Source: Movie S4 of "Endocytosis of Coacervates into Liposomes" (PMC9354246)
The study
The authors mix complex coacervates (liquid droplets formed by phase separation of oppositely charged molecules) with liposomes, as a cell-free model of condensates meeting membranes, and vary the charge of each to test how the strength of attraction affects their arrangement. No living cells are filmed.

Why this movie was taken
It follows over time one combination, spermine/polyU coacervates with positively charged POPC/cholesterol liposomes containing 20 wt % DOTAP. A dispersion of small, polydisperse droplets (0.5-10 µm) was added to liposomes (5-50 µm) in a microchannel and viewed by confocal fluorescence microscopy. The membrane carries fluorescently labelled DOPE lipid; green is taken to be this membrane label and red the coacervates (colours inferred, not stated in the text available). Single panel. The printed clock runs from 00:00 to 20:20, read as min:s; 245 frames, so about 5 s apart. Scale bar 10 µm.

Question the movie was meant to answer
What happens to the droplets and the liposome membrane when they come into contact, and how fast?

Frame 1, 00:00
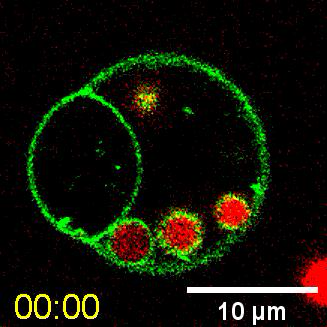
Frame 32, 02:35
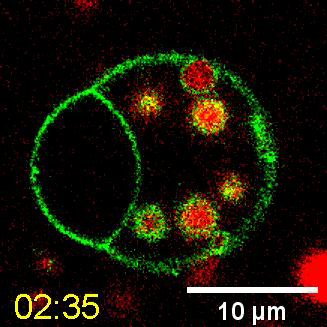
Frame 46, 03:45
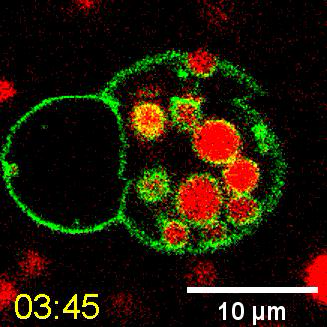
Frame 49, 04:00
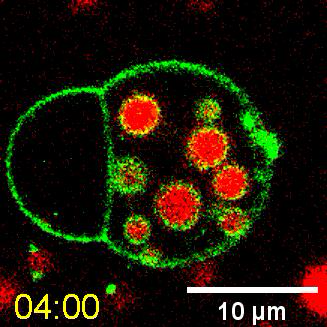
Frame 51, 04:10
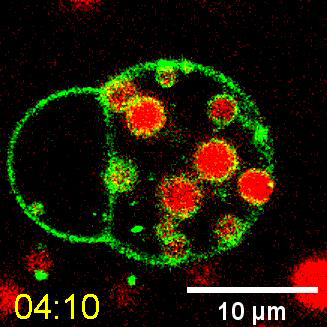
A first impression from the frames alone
Membrane budget does not close: many coats, but no shrinking outline. Seen: about sixteen lipid-rimmed profiles lie in one slice of the larger compartment at 20:20, against four at 00:00, and the liposome's overall section has not shrunk. Estimate: at roughly 1.5-3 µm each, these coats would hold a few hundred µm² of bilayer, perhaps a quarter to a half of the compartment's own surface, before counting droplets outside the slice. Known: a bilayer stretches only a few percent before it ruptures. Inference: a smooth taut liposome could not pay for this, so there must be a hidden reservoir (folds, tubes, stacked membrane), lipid added from outside, coats from other small vesicles, or many droplets already enclosed before the movie. The notes say spare membrane is limiting but do not ask where so much came from.

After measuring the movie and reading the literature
Droplet compartment shrank; membrane balance remains undecided
In this one filmed pair of joined liposomes the overall outline stays the same while coated droplets multiply in view, but the droplet-filled half does shrink, and a single moving slice cannot show whether that loss is enough to pay for the coats.

What cannot be settled comes first: there is one liposome pair, one moving slice, and no z-stack over time. Neither a membrane deficit nor a balance can be proved here.

The worry is sound in principle. Wrapping a droplet costs 4πr² of bilayer, and a taut sphere of fixed volume has almost none to spare. The count is real: coated profiles rise from 6 to 16, twelve clearly ringed. The joint outline does not shrink; section +5%, perimeter +6%.

But that outline belongs to two joined compartments. Fitted alone, the droplet-filled one goes from 8.07 to 7.58 µm in radius, and its outer cap plus septum from 862 to 731 µm². The small lobe bulges out at the same time and hides this. So the reader's premise, that nothing shrank, fails for the compartment that matters.

Timing complicates the accounting. At frame 46 (03:45) the pair shifts 1.45 µm and enclosed bright red area doubles in 5 s, while three of four outside droplets stay within about 10%. The number of profiles does not jump, 9 before and 8 after, so droplets are mainly being cut nearer their middles. About 40% of the coat-area gain is of this kind; the later rise in number is not explained by it. The paper's stacks show droplets low in the liposomes, so slice height matters.

The in-slice figures are similar: coats gain about 95-125 µm², the compartment loses about 80-130 µm². Several results go the other way. By one measure coats gain 45-80 µm² after frame 49 with no further loss; by the other they are flat. A rough 3D estimate gives a gain of 200-400 µm², more than the loss. In-slice green rises by a third despite dimming, and the right wall brightens relative to the left. If the septum is a single shared bilayer, total membrane falls only 36 µm². The small lobe's apparent 22% volume gain shows how large the geometric error is. Outside lipid therefore remains possible.

The authors measured this liposome: perimeter -12 ± 8% after about 20 droplets, with a warning about focus. The budget argument is published for nanoparticle uptake (PMC4311713), and the need for excess area for condensates (PMC11187966).

What is left is modest: in one pair, the neighbour's dent flattens as the compartment loses area. That the dent paid for the coats is a guess, and a roll of the pair could look the same.

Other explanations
Lipid added from outside or from stacked deposits (about 30% that it contributes appreciably; untested). For: in-slice green rises 1458 -> 1957k (+34%) although the left wall dims about 30%; right wall brightens relative to left; a very bright clump sits at the junction and top wall between about frames 75 and 125. Against: green is 1899k before and 1912k after the clump, with no matching lasting step; part of the rise (1570 -> 1795k) comes at the frame-46 shift and may be reslicing.
Unresolved folds or tubes in the wall (about 15%). For: right wall starts broader, 0.76-0.99 vs 0.42-0.57 µm. Against: an obliquely cut wall looks the same. The early right-wall fluctuation test failed (std 1.85 µm, contaminated by droplets); later windows give 0.24-0.36 right vs 0.22 left, no useful difference.
Coats from other small vesicles (under 10%; untested). Against: Fig 1e shows the main wall wrapping one droplet.
No real uptake, only reslicing (under 5%). Against: that same filmed entry.

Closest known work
PMC9354246 (source, opened): same liposome; reports perimeter loss and the focus caveat; no sum of coats. 
PMC4311713 (opened, passages; nearest for the argument): silica nanoparticle uptake by giant vesicles; constant area and volume cannot explain massive uptake; vesicles lose over 50% of area and pores releasing contents are proposed. Differs: nanoparticles, plain shrinkage. 
PMC11187966 (opened, passages): condensate engulfment depends on excess area, which can be stored in nanotubes; says the JACS uptake relies on available excess area, presumably by deflation. Differs: light-made area, mostly single droplets. 
PMC9965763 (opened, passages): review; deflation lowers tension and allows complete engulfment. 
PMC9899248, PMC7441142 (search listing only). 
Left as new: only the timing of the compartment loss with the flattening septum in this one pair.

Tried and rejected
First lobe fit captured interior droplets. First septum fit failed in several windows, replaced by a path-based fit. Early right-wall fluctuation test invalid. First droplet script crashed, rewritten. Septum brightness in lower rows contaminated by a droplet, repeated on upper rows. My earlier wording that coated droplets mostly arrive in one frame was withdrawn: area jumps, number does not. Bilayer number per coat not attempted: many rims are cut off-centre.

